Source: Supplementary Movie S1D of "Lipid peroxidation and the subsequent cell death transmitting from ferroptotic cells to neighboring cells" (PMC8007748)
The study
Ferroptosis is an iron-dependent form of cell death involving lipid peroxidation. The authors ask whether cells undergoing it affect nearby cells that were never given the inducing drug, using transfer of culture medium and cocultures of mouse embryonic fibroblasts (MEFs).

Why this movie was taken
It is one of the erastin-treated cocultures (S1C-F); S1A-B are the cocultures without erastin. Wild-type MEFs were exposed to 10 µM erastin, a ferroptosis inducer, for 24 h. The medium was then replaced with annexin V binding buffer plus 10% serum to remove erastin, and untreated MEFs from Kusabira Orange (KuO) mice were added. Single panel, merged: oblique-contrast transmitted light (grey), KuO (red, marks the added cells; wild-type cells have no red) and FITC-annexin V (green, labels dying or dead cells). 20x objective, one frame every 10 min for 15 h, starting 1 h after the KuO cells and annexin V were added. No printed clock. Scale bar probably 50 µm, as in the matching figure.

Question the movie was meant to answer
What happens over time to the KuO cells and to the wild-type cells around them?

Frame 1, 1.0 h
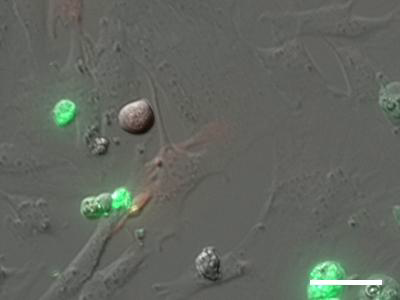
Fibroblasts normally hold lipid peroxidation in check by importing cystine through system xc⁻ to make glutathione, which the enzyme GPX4 uses to detoxify lipid peroxides. From other work, erastin blocks that import, so iron-driven peroxidation builds up until the plasma membrane fails. Here the wild-type MEFs had 24 h of erastin before it was washed out, and the KuO cells never received it directly. The coculture therefore asks whether dying cells can pass damage to healthy neighbours. Annexin V binds phosphatidylserine, which is exposed when it flips outward or when a torn membrane lets the probe inside, so it reports dying or dead cells but not ferroptosis specifically; Jurkat cells exposed phosphatidylserine in apoptosis, necroptosis and ferroptosis alike (PMC6368547).

At 1 h the wild-type population is mixed. Several rounded, granular cells already bind annexin V, one lumpy, contracted cell binds none, and many others remain flat, spread and unlabelled, so erastin has not killed them all. Among the added cells, one KuO cell has attached and extended processes, one of them reaching a cluster of annexin-positive cells; the mixed signal there may be overlap or adhering debris. The faint spread edge of a second attached KuO cell reaches into the field. Another KuO cell is round, smooth-edged and annexin-negative, probably still settling, though rounding for division is possible. The KuO cells thus begin largely intact, close to both dying and surviving wild-type cells.

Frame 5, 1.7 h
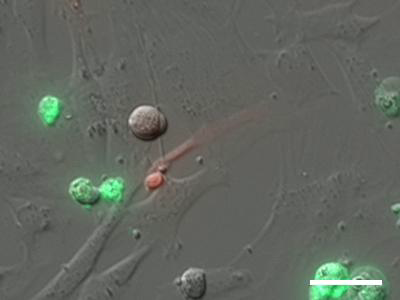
The attached KuO cell is migrating: it pushes its thin front roughly 25 µm farther from the dying cluster in 40 min while pulling in its rear. The tail that ran past the annexin-positive cells stays stretched for about 20 min, then lets go and recoils within one or two frames, leaving a compact, KuO-rich lump behind the advancing front. In migrating fibroblasts this usually means rear adhesions released under actomyosin tension. Local injury could also collapse a process, but the retracted part does not bind annexin. The mixed signal noted at 1 h is gone by the next frame, so overlap or adhering debris explains it better than damage to this cell.

The lumpy, unlabelled wild-type MEF changes from a knobbly, blebbing body at 1.3 h to a smoother sphere by 1.7 h, leaving its footprint on the substrate. Its cortex is probably giving way to swelling, yet it binds no annexin.

The round KuO cell still has not spread and now bears a smooth, clear bulge that shifts along its edge. This is probably a bleb, where membrane lifts off the cortex; blebbing occurs in both settling and stressed cells. It remains annexin-negative, so neither KuO cell followed here yet shows membrane failure.

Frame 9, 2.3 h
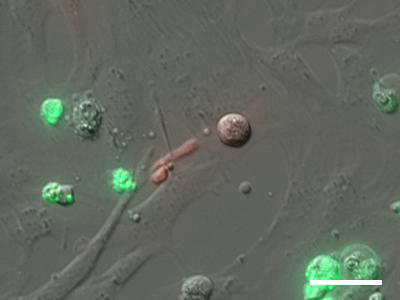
Erastin-exposed wild-type cells are still dying after washout. The MEF that had rounded into a smooth sphere binds no annexin at 2.0 h, then labels weakly but measurably from 2.2 h, so swelling comes first and phosphatidylserine becomes accessible afterwards. Beside an annexin-positive corpse, a ragged granular mass appears between 1.7 and 1.8 h, compacts into an oval, then by 2.3 h is ringed by vesicles and debris. It is probably a flat MEF that collapsed in place as its anchorage and cortex failed, although a corpse settling from the medium would look similar. Its annexin signal is weak and rising. Peroxidised membranes would explain both deaths, but apoptosis is not excluded. The strand linking two annexin-positive bodies also breaks.

The attached KuO cell keeps its thin front where it had reached, so it has slowed rather than retracted. Its body has split visually into a KuO-rich strand and the rear lump, which stays in place. The round KuO cell loses its bleb, then shifts roughly 65 µm in about 10 min to lie across that front, too fast for crawling, so it is probably drifting unattached. Both KuO cells remain annexin-negative.

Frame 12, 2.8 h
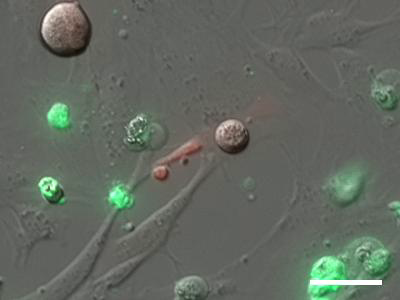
The collapsed wild-type MEF now looks like a lytic corpse. It compacts further and leaves the place where it appeared, then bears a smooth, clear balloon beside its granular remnant by 2.8 h. In erastin-treated NIH-3T3 fibroblasts, cells round up and raise a single swelling bleb before the membrane breaks down, and water entry through nanometre pores drives it (PMC8167089); late apoptotic cells can swell too. Annexin V is weak but continues to build, so labelling lags behind collapse. The oval of granules beneath its old position was visible before the collapse and stays put, so it is probably the flat nuclear region of a living neighbour rather than debris. The other swollen MEF keeps gaining annexin slowly. Nearby, an unlabelled wild-type MEF draws its broad sheet into a thicker spindle and keeps its long process, evidence that some exposed cells remain mechanically active.

The attached KuO cell's lump rounds into a bead beside the thin strand, perhaps a sealed-off rear fragment, while its faint front persists beyond the round cell. A third round KuO cell, about 35 µm wide, enters the field; swelling, mitotic rounding or drifting are all possible. The KuO cells in view remain annexin-negative.

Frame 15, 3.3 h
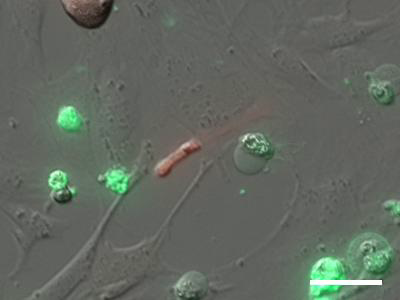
The attached KuO cell is still alive and contractile, drawing its rear bead back into its body just after a corpse touches or overlies it. At 3.2 h the drifting lytic corpse lies across the KuO strand and bead; by 3.3 h it has moved on past the front, and the bead and strand have merged into a blunt rod with no annexin on it. The mixed signal at 3.2 h is therefore overlap. The fine fibre running from the bead toward the annexin-positive corpse disappears at the same time, perhaps a tether giving way. The bead was therefore probably never sealed off, as I suggested at 2.8 h. The thin KuO front persists.

The lytic wild-type corpse is now fully detached. Its clear balloon enlarges while annexin V stays modest over the granular remnant, consistent with continuing water entry and growing access to phosphatidylserine. A nearby exposed MEF re-spreads its body while keeping its long process, so its earlier thickening was reversible.

Two touching KuO spheres, each roughly 27 µm wide, stand where the large KuO cell had been at 3.0 h. The smaller round KuO cell left its place in the same frame, and one broad outline is back at the field edge by 3.2 h, so a passing pair of loose cells fits better than cytokinesis. The KuO cells in view remain annexin-negative.

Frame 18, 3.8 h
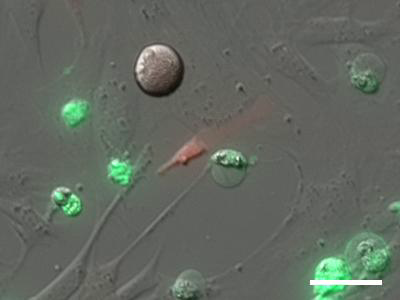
The attached KuO cell is reshaping like a living fibroblast: its blunt rod becomes a tapered body with a short tail by 3.5 h and keeps that form, while the thin front broadens slightly without clearly advancing. The cell is probably moving cytoplasm out of its contracted rear as it re-spreads. It stays annexin-negative after the overlap with the lytic corpse, which still drifts within a few micrometres, but such contact is too brief to exclude a delayed effect. The corpse's balloon has stopped growing, perhaps because leakage has equalised its contents with the medium.

The large KuO cell moves roughly 85 µm in the last 10 min, so it is unattached and drifting. It is a single smooth sphere, still about 35 µm wide and annexin-negative, as expected if it never divided. Behind it, only a thin process remains of the second attached KuO cell whose spread edge lay there at 1 h; that cell has narrowed or pulled back out of the field.

The nearby exposed MEF narrows its body again while keeping its long process, so its contractility persists.

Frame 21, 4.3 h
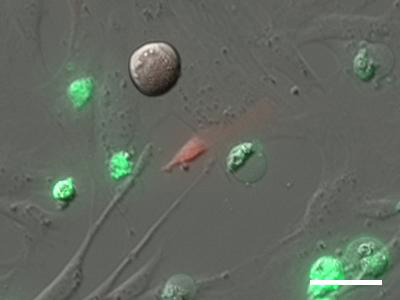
The large round KuO cell still has a working cortex. A low bulge appears on one side at 4.0 h and a small clear bleb on the opposite side at 4.2 h; both are gone by 4.3 h. Blebs usually form where membrane lifts off the actin cortex, and they retract as actomyosin reassembles beneath it, unlike the lasting balloons on the corpses. Blebbing could also signal stress, but this cell remains annexin-negative. It now shifts only a few micrometres, so it may have made a weak first contact, though it has not spread.

The attached KuO cell shortens its tail and broadens its body, with no annexin binding.

Among the exposed wild-type cells, a flat MEF beyond the lytic corpse loses its long, curved edge and becomes a spindle with a straighter process, probably releasing adhesions under tension. Another thins its body but keeps its process. The lytic corpse turns, confirming detachment, while its balloon and weak annexin signal change little.

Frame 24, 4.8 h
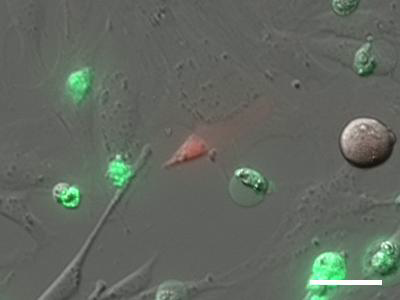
An exposed wild-type MEF abruptly withdraws the long, thin process that ended beside the attached KuO cell. The process holds until 4.5 h, shortens by about 55 µm by 4.7 h, and is nearly gone by 4.8 h. This probably reflects lost tip adhesion followed by actomyosin-driven recoil. A small lump remains near the former tip, perhaps a torn-off fragment or debris. Collapse preceding death is possible, but no annexin marks the process. Another exposed MEF spreads its spindle back into a broad, granular sheet, repeating its earlier reversible changes.

The round KuO cell blebs again, with a clear bulge on its lower flank by 4.7 h, then a similar cell sits roughly 165 µm away at 4.8 h. If it is the same cell, it is drifting unattached, so the weak contact I suggested at 4.3 h did not hold. Persistent blebbing without spreading hints at stress but not membrane failure. Both visible KuO cells remain annexin-negative; the attached one keeps its broad body, tail and thin front.

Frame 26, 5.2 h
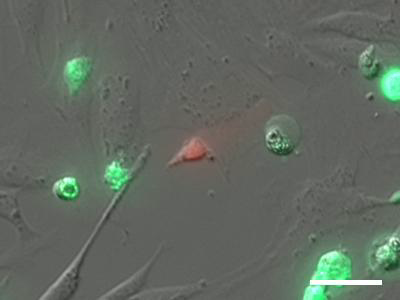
The round KuO cell leaves the field within 10 min of its large jump, which supports my reading that it is unattached. It is annexin-negative when last seen, so its later fate is unknown. At 5.2 h a smooth sphere with very strong annexin V labelling enters on the same side. It is smaller and shows no KuO, so it is probably a drifting wild-type corpse, though such intense annexin signal could mask weak KuO.

What looks like the same lytic corpse holds until 5.0 h, then shifts about 40 µm and turns over, its balloon intact and its annexin V still weak. Its membrane is probably leaky but not fragmented, and the contrast with the sphere shows how variably corpses bind the probe.

Surviving exposed MEFs stay mechanically active: one extends its pointed tip by roughly 10 µm, and another thickens from a faint sheet into a ridged spindle. The attached KuO cell shortens its tail slightly, keeps its thin front and remains annexin-negative.

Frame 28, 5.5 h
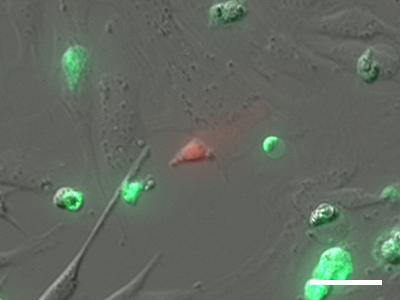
Detached wild-type corpses are now moving around the coculture, so their debris touches cells far from where they died. The lytic corpse still lies beside the KuO front at 5.3 h; by 5.5 h a small, strongly annexin-positive corpse with its own clear balloon occupies that spot. A larger ballooned corpse with weak annexin V sits about 70 µm away and is probably the original, drifted and turned over. Shrinkage with sudden annexin uptake is possible but fits less well. Another weakly labelled, ballooned corpse has also drifted in, so lytic-looking death is not confined to one cell.

An annexin-positive corpse shifts about 15 µm along a living MEF's process and becomes more compact, with an unlabelled vesicle beside it, perhaps as its last adhesions fail. The process holds its shape, so this contact causes no visible injury.

The attached KuO cell blunts its tail slightly, keeps its thin front and remains annexin-negative, with no visible sign yet of transmitted damage.

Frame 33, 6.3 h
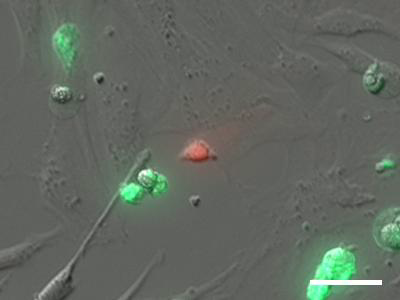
The attached KuO cell meets a corpse again, as it did at 3.2 h, and still keeps its membrane barrier. At 6.0 h an annexin-positive corpse with a clear balloon lies across its tail; by 6.2 h what is probably the same corpse sits on its far side, and the KuO cell carries no annexin. The mixed signal was therefore overlap, not KuO death. By 6.3 h the cell has shortened its tail by a few micrometres and gathered into a rounder, KuO-brighter body while its thin front persists. Renewed contraction and thickening would explain this; early stress remains possible. The contraction follows the contact closely, but the tail had begun to blunt before it, so contact cannot be named as the cause.

Surviving exposed MEFs still remodel. One spreads from a narrow, branched form into a broad granular sheet, while the MEF with the long process thickens its body and thins the process, probably by contraction. A half-labelled corpse drifts about 45 µm in the last 10 min and lodges against the annexin-positive corpse on that process. Uneven labelling suggests local membrane damage or two adhering bodies.

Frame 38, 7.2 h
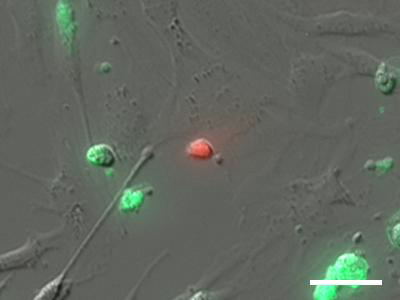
The attached KuO cell keeps drawing in: its pointed tail disappears by about 6.7 h, its body becomes a compact, KuO-brighter oval, and its thin front dims without fully vanishing. Actomyosin tension is probably pulling cytoplasm toward the body as adhesions weaken. Because the cell does not re-spread as it did after earlier contractions, stress is now more plausible, but it still binds no annexin and death cannot be inferred. Migration or preparation for division could also round it.

The half-labelled corpse separates by 6.5 h into two touching bodies, one annexin-positive and one granular and nearly unlabelled, so two adhering bodies explain it better than local membrane damage. They overlap progressively and by 7.2 h annexin V covers much of a single oval, through superposition or late uptake. A nearby vesicle gains weak annexin signal gradually.

The teardrop-shaped annexin-positive body narrows and shifts about 15 µm along a thickening process, perhaps carried by a living MEF beneath. Other exposed MEFs continue remodelling unlabelled.

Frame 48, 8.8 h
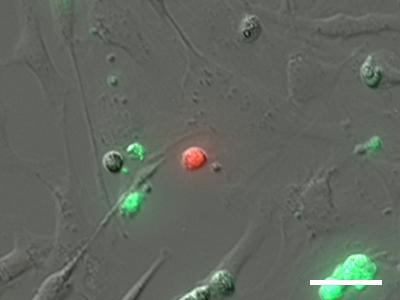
The attached KuO cell completes its rounding: its thin front is withdrawn or becomes undetectable by about 8.0 h, and its oval body becomes a granular sphere roughly 18 µm wide by 8.8 h. Adhesions have probably failed under cortical tension. Rounding has taken over two hours, slow for mitotic entry, and no division follows, so injury or detachment is now likelier. The cell still binds no annexin, so death remains unproven, as does any damage passed from its neighbours.

The two adhering bodies slide over each other, then part by 8.8 h, leaving the granular sphere almost unlabelled beside an annexin-positive fragment. The merged signal at 7.2 h was therefore superposition, not late uptake. More granular or ballooned bodies with little annexin enter the field.

One exposed MEF shifts cytoplasm toward the tip of its long process: the tip's small knob lengthens into a spindle-shaped swelling with a fine point aimed at the KuO cell, despite the annexin-positive corpse lying against it. A fainter process arches alongside toward the same cell. Surviving exposed cells thus still remodel their processes while this unexposed cell rounds.

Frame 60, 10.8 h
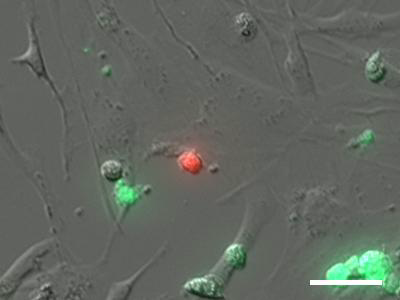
The rounded KuO cell now looks increasingly unhealthy. It stays a smooth sphere until about 9.5 h, turns oval by 9.8 h, then by 10.2–10.8 h becomes rough-edged and angular without re-spreading. Cortical failure or fine blebbing would explain this, and corpses here have already shown that visible collapse can precede annexin uptake. The cell still retains KuO and binds no annexin, so its death remains unproven.

The swollen process tip of the exposed MEF breaks away and disintegrates against the KuO cell. Its fine point reaches the KuO cell by about 9.5 h; its tail toward the parent cell thins, beads and is gone by 10.3 h; the freed piece turns granular at 10.5 h and curls up by 10.8 h as a ragged, unlabelled remnant touching the KuO cell. It was probably pulled loose from its parent and then collapsed. The fainter arched process beside it survives as a separate strand to 10.5 h and then merges with the remnant's outline. The KuO cell had rounded before this contact, so the fragment did not start its decline, but it could add to it.

Elsewhere, two exposed MEFs contract from flat sheets into sharp spindles, unlabelled. Two corpses ride on an exposed MEF's broad process, and one gains annexin steadily, consistent with slow late uptake.

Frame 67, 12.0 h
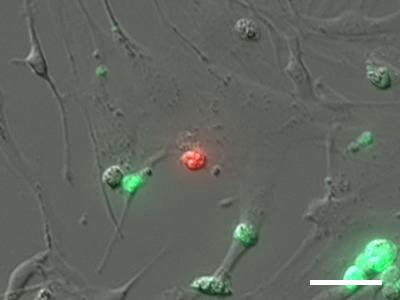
The unexposed KuO cell is still changing shape, so I would not call it dead. It goes from angular to rounder by 11.3 h, lobed at 11.7 h, round again at 11.8 h, then knobbly with patchy KuO at 12.0 h. Reversible lobes suggest blebbing driven by a contractile cortex, which can occur in stressed or dying cells; passive jostling is also possible. It retains KuO, shows no annexin and does not re-spread.

The arched process of an exposed MEF, present since before the neighbouring process tip broke away, stands clear again from 11.0 h and still reaches toward the KuO cell. The broken tip has shrunk to a clump of unlabelled vesicles clinging to the KuO cell. One process of the exposed cells was thus lost while the one beside it held.

A broad exposed MEF near the bright annexin-positive cluster releases one edge between 11.2 and 11.3 h, then draws in to a narrow body with long processes by 12.0 h. Only a small attached bead binds annexin weakly, so contraction fits better than death.

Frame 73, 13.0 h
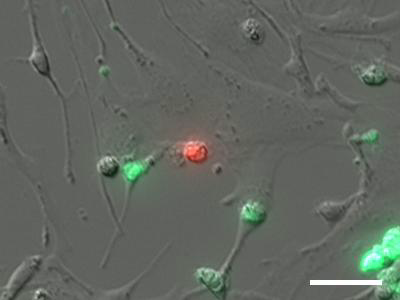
The KuO cell is rounded but still has a working cortex. Between 12.5 and 12.7 h it pushes out a KuO-filled protrusion of roughly 5 µm that touches the small vesicle beside it, then withdraws it and is a compact sphere again by 13.0 h. A one-sided extension and retraction like this suggests actomyosin activity more than the passive jostling I allowed for at 12.0 h, probably a bleb or a failed attempt to spread. The cell keeps its KuO and stays annexin-negative beside the granular debris.

The exposed MEF near the annexin-positive cluster keeps contracting. Its long lower process thins and shortens by roughly 40 µm, mostly by 12.5 h, while its ragged body gathers into a thick teardrop. The opposite process thickens and bends, as released adhesions would allow. It remains unlabelled, so contraction still fits, but early collapse is possible.

One ballooned corpse loses its clear dome by about 12.5 h and turns ragged, probably because the swollen membrane ruptured or deflated.

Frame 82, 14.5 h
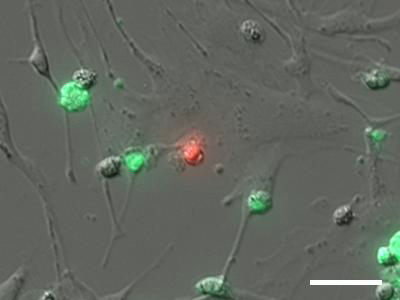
An exposed wild-type MEF near the annexin-positive cluster is now rounding up and probably dying. Its teardrop body shrinks stepwise, withdrawing its ragged edge to become triangular by about 13.5 h, nearly round by 14.3 h, and a dark, granular sphere with one short stub by 14.5 h. Faint remnants stay on the substrate where it was spread. Earlier I favoured simple contraction; without re-spreading and with new granularity, collapse now fits better. It binds no annexin V, like the other MEF that collapsed before labelling, so a living rounded cell is not excluded.

The KuO cell loses its even outline: KuO becomes patchy from about 14.0 h, and by 14.5 h speckled KuO extends several micrometres beyond a brighter core, with a KuO-poor dome at the opposite edge. Coarse blebbing or early fragmentation is likely, though weak spreading is possible. It still retains KuO and binds no annexin, so lysis is unproven.

A strongly annexin-positive corpse and a granular, unlabelled one drift in together during the last 10 min.

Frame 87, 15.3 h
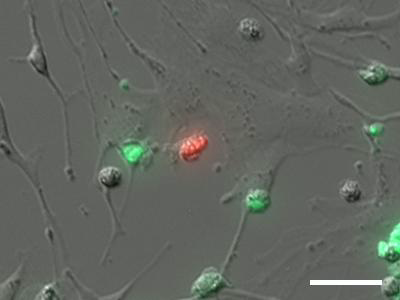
The unexposed KuO cell is probably dying, although its membrane has not visibly failed. Its speckled rim draws into a lobe by 14.8 h, and by 15.0–15.3 h the cell is a knobbly oval roughly 24 µm long, with KuO packed into several rounded globules. This fits coarse blebbing or early fragmentation and weakens the spreading I allowed for at 14.5 h. It keeps KuO and binds no annexin V, so neither ferroptosis nor transfer from its neighbours can be concluded. The strand reaching it from beside the annexin-positive corpse fades by about 15.0 h, leaving it more isolated.

The exposed MEF that rounded near the annexin-positive cluster loses its stub and shifts about 15 µm between 14.7 and 15.0 h, so its last adhesions have given way. It remains granular and unlabelled, like the earlier collapse that preceded labelling, supporting death over simple contraction. Another granular, unlabelled body separates from its annexin-positive neighbour and rounds up. The two drifting corpses float off by 14.7 h, while nearby spread MEFs keep their processes.

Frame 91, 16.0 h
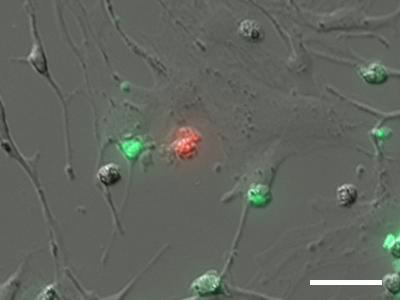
The unexposed KuO cell is still breaking its surface into blebs or fragments, so death remains the likeliest outcome, though this is not proven. Its compact oval loosens from about 15.7 h, and by 16.0 h it is a two-lobed cluster of KuO-filled globules roughly 22 µm long, with no re-spreading. The retained KuO and lack of annexin V argue against extensive membrane rupture. One such cell, without its erastin-free control here, is compatible with damage passed from its neighbours but cannot show it or identify ferroptosis.

The exposed MEF that rounded near the bright annexin-positive cluster roughens into an uneven, knobbly body by 15.7 h, then is more compact by 16.0 h. It stays unlabelled, so weak cortical activity or rotation of a loose corpse could explain this. The thin strand that lay beside it fades, probably a leftover retraction fibre.

The spread MEFs barely change, so some exposed cells still look intact about 15 h into the coculture.

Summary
Erastin blocks cystine import, starving GPX4 of glutathione so that iron-driven lipid peroxidation can break membranes. Annexin V reports exposed or accessible phosphatidylserine, not ferroptosis specifically. At 1.0 h, after washout, some wild-type MEFs were already annexin-positive while others remained spread. One unlabelled, blebbing MEF became a smooth sphere by 1.7 h and labelled weakly only from 2.2 h. Another probably collapsed by 1.8 h and ballooned by 2.8 h, with weak annexin labelling building up; a third rounded up by 14.5 h, still unlabelled. Corpses detached and drifted, while surviving MEFs repeatedly contracted and re-spread. Later, many were narrow with long processes.

The attached KuO cell first remodelled normally, advancing its front about 25 µm by 1.7 h, pulling in its rear by 3.3 h and re-tapering by 3.5 h. Corpses overlay it at 3.2 and 6.0 h without labelling it. From about 6.3 h it contracted without re-spreading, and it was a sphere by 8.8 h. A broken MEF process tip disintegrated against it at 10.5–11.0 h. It roughened by 10.8 h, still made a reversible protrusion at about 12.6 h, and was a cluster of KuO-filled globules by 16.0 h, probably dying. It retained KuO and never clearly bound annexin V.

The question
The movie answers this partly. For the KuO cells, the one attached cell followed throughout goes from spread (1.0 h) and tapered (3.8 h) to contracted (6.3–7.2 h), round (8.8 h), knobbly (12.0 h) and fragmented-looking (16.0 h). It probably dies, without demonstrated membrane rupture. The round KuO cells drifted away and a second attached one left the field, so their fates are unknown. Wild-type fates are mixed: some die and swell (1.7–3.8 h) or collapse late (14.5 h), while others stay spread at 16.0 h.

In the two erastin-free companion fields (S1A-B), attached KuO cells stay spread for the whole 15 h in the same buffer. In the other erastin cocultures (S1C, E, F) at least one KuO cell rounds and becomes globular while keeping KuO, although other KuO cells stay spread in S1E-F. The decline here is therefore linked to erastin-exposed neighbours rather than to the buffer alone. With few cells and no lipid-peroxidation readout, the movies cannot establish ferroptosis in the KuO cell or what was transferred; carried-over drug is not excluded by imaging.

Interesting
First, collapse or swelling precedes annexin labelling, and some granular bodies stay almost unlabelled for hours (1.7–2.3 h; 7.5–16.0 h). Phosphatidylserine may become accessible late, so annexin counts could underestimate death. I am fairly sure of the lag, less sure that every unlabelled body is dead. Co-imaging a membrane-impermeant DNA dye and a lipid-peroxidation probe would test this.

Second, the KuO cell breaks into globules without the large clear balloon seen on wild-type corpses. Erastin-treated NIH-3T3 cells raise a single swelling bleb before rupture (PMC8167089), which the balloons resemble and this KuO cell does not. It may be dying differently or more slowly. Confidence is low, with one cell. Ferrostatin-1 and a caspase inhibitor would separate these.

Third, contact alone does not decide survival. Living MEF processes carry annexin-positive corpses for hours without visible injury (5.5–16.0 h), and the KuO cell re-spread after its first corpse contact at 3.2 h but contracted around its second at 6.0 h. In other cells, ferroptosis spreads between closely apposed plasma membranes and stops when extracellular iron is chelated (PMC11947162); a drifting corpse may make too little contact, or survivors may resist peroxidation. Confidence is moderate for the contacts, low for the cause. Tracking contact time against survival, with GPX4 inhibition or iron chelation, would test it.

